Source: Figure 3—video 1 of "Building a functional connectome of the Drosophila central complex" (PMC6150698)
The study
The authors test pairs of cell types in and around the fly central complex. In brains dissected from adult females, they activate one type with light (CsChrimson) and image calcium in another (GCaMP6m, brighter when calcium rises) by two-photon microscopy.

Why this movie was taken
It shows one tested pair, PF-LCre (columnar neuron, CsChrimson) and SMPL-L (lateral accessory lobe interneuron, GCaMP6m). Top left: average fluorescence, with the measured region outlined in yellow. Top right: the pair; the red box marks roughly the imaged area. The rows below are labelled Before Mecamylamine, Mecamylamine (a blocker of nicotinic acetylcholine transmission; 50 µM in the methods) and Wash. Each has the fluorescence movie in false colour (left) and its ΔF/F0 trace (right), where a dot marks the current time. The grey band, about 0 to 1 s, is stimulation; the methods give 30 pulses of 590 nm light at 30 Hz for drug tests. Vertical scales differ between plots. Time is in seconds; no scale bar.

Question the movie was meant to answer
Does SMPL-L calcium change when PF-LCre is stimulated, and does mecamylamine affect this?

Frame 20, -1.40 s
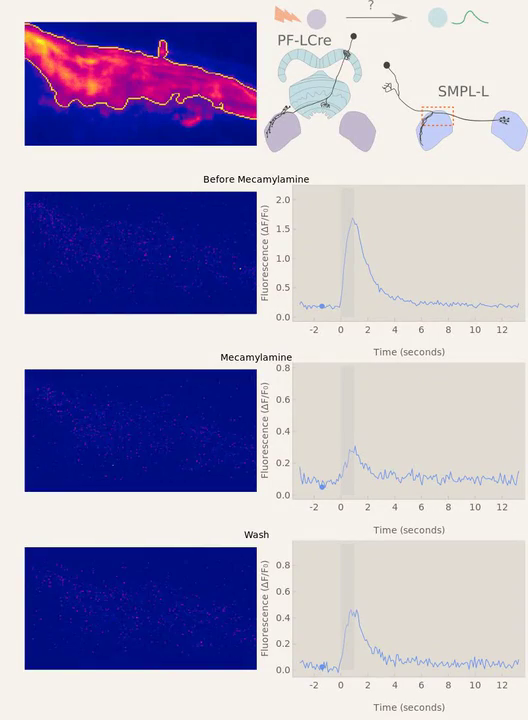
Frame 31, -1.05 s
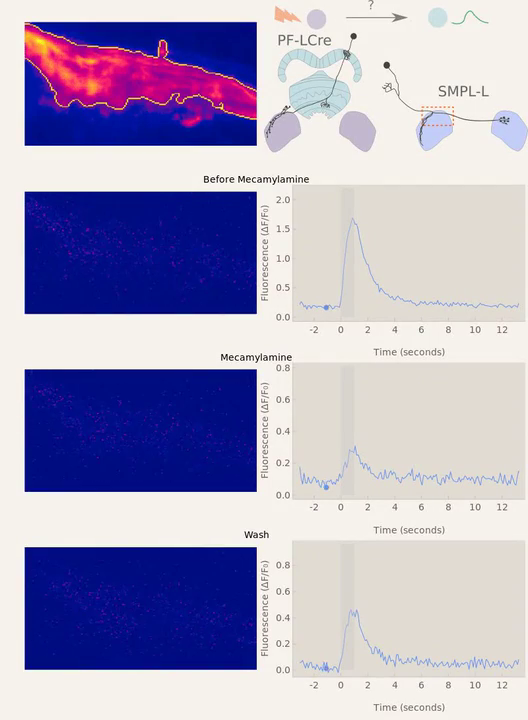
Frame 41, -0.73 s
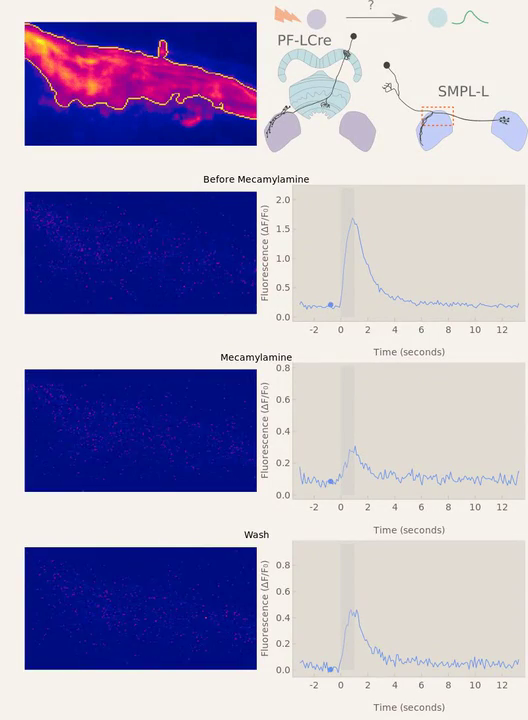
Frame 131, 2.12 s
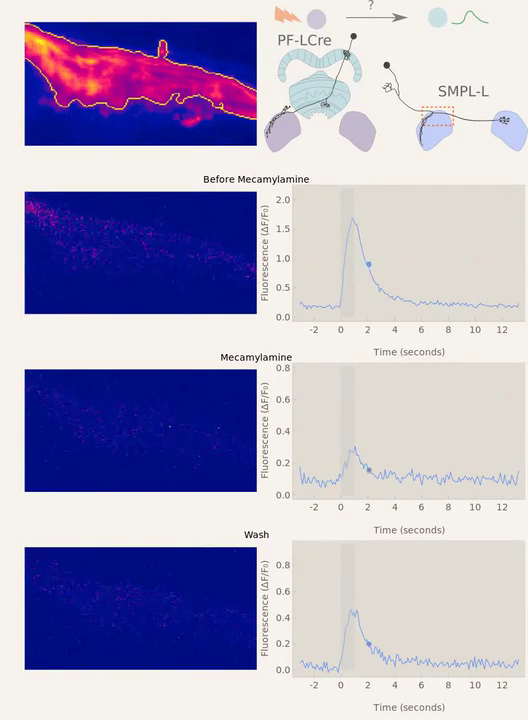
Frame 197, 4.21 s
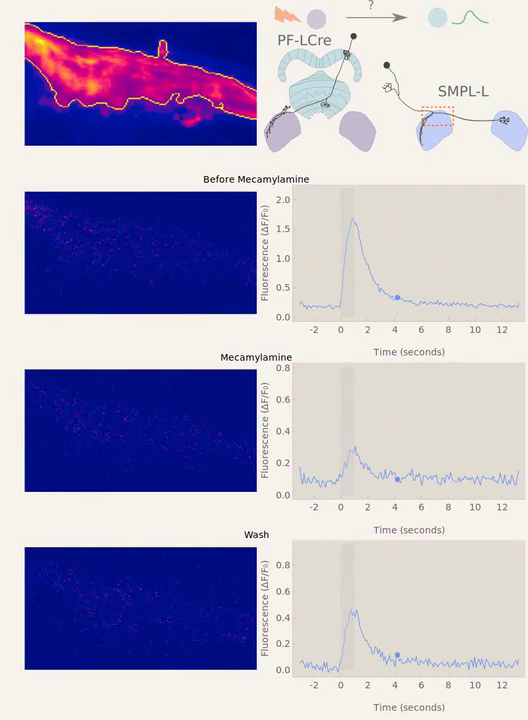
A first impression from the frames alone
Calcium is concentrated in the tract-like edge and entry end, not where resting indicator is most widespread. Seen: at 0.60 s the upper margin lights first. By 1.04 s the entry end is the brightest place, and it stays brightest through about 3.2 s. The broad body, well filled with GCaMP6m in the average image, changes less. My earlier notes put the gain at two to three times rest in the margin and entry end, against less than one in the body, with the entry end about 0.2 s late at half-rise. Inference: a large response in a tract rather than in arbors suggests voltage-gated calcium entry in the primary neurites, perhaps near a spike initiation zone. Alternatively, only some SMPL-L cells are driven and their neurites run along that edge. Images appear to be held for several video frames, so the lag spans only about two real samples and is less certain than the spatial pattern.

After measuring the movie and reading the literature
Calcium rises mostly along one nerve-fibre strip
In the one fly brain shown, activating one cell type raises calcium in its partner cells mainly along a narrow strip at one edge of their fibre bundle rather than evenly across it; why is untested.

First, what is missing: this is one brain, one trace per condition and a compressed false-colour movie. Neither other movie shows SMPL-L, and the tests of cause (single-cell label, focal series, voltage imaging, channel block) could not be run.

PF-LCre neurons carry output from the fly central complex and excite SMPL-L interneurons. The paper averages calcium over the whole labelled bundle. The reader noticed that the response is uneven, and in this brain it is. The upper margin outdoes the body beneath it in 12 of 12 image columns before the drug, 11 of 12 in mecamylamine and 12 of 12 in wash. Margin and body are equally bright in the average image, and pixels matched for resting signal still differ, 40.6 against 15.0, so no monotone colour scale explains it. In-plane motion, saturation and chance do not either. In video 2 the same method finds no edge strip.

Several measurements went against the reader. The display exaggerates gains: margin is nearer 1.3 to 1.9 times rest, body about 0.5. The entry end is also brightest at rest, so it largely follows label. It already outshines the margin at 0.40 s. Its half-rise lags, 0.40 against 0.26 s, by one to two images; the lag is not secure in wash, and margin before body is not established.

In mecamylamine the mid-strip keeps 28-38% of its gain, the entry end and left body about 5%. But right margin and right body keep the same share, 18-19%. The tissue also shifted and the entry end dimmed at rest, so focus may have changed. I draw no claim of a drug-resistant strip.

What is the strip? Figure 2C, for this pair, shows the imaged area as a tuft just below the bundle running to the midline, beside the PF-LCre overlap. By inference the margin is through-running fibres and the body includes arbors, which supports the tract half of the reader's idea. A driven subset of cells, calcium channels in neurites, or dilution by other labelled processes could each produce it. A spike initiation zone is not supported: the strip crosses the field without a hot spot. Figure 3Ai and the movie mark different imaging sites, so the name 'entry end' is uncertain.

I found no report or plot of the pattern in the source text and figures opened. Local calcium in fly interneurons is known from PMC9884108 and PMC7541083. What remains new is its uneven spread in one SMPL-L bundle: a modest lead that the authors' raw data could settle.

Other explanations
Two mechanisms that could lie beneath the best reading, not separated by this movie:
a. Only some of the ~12 cells per hemisphere are driven and their neurites form the strip. ~35%. Fits a sharp strip; no single-cell evidence.
b. Voltage-gated calcium entry in the primary neurites of all cells. ~20%. For: large signal in fibres; PMC9884108 finds sodium-channel label mostly in primary neurites of spiking fly interneurons. Against a spike initiation zone: strip crosses the whole field, no hot spot; entry end lags before the drug. No voltage data.

Rivals to it:
1. Body signal diluted by out-of-focus or non-responding labelled processes of other cells. ~25%. For: Fig 2B-C shows many other green cells and arbors; right body keeps as much of its gain in mecamylamine as right margin; focus may have shifted. Against: absolute change is also larger in the margin at matched rest.
2. Direct light response or mixed driver expression in the strip. ~10%. For: mid-strip keeps 28-38% of its gain in mecamylamine. Against: still cut by about two thirds; incomplete block suffices; authors say only GCaMP arbors were imaged.
3. Motion, saturation or colour scale. <5% for the pattern; scale does inflate the gains.

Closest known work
Nearest: PMC6150698 (opened), same pair and movie; reports a strong, mecamylamine-sensitive average response. Left as new: only its uneven spread within the ROI, in one brain.
PMC9884108 (opened, passages): nonspiking antennal lobe interneurons respond in restricted regions, spiking ones throughout. Same: unequal calcium within labelled interneuron processes. Differs: other cells, odour stimuli, glomeruli.
PMC7541083 (opened, passages): APL activity stays local. Differs: one nonspiking cell, local stimulation.
PMC9477501 (opened, search hits only): no SMPL-L input positions in the hits.
PMC6664352 (opened; no match to fly or insect terms): general review, abstract only.

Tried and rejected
Colour-map inversion collapsed dim pixels; replaced by the red channel calibrated on the plotted trace. In-plane motion, saturation and chance windows rejected; display effect rejected by matched-rest pixels and video 2. Dropped from my first draft: that the strip may be the part nearest PF-LCre terminals (Fig 2 says only GCaMP arbors were imaged); that drug resistance marks the whole strip. Margin-before-body timing not established. A check stopped with an error on a last, empty bin after printing what I use. Searches for a published SMPL-L compartment map gave none.

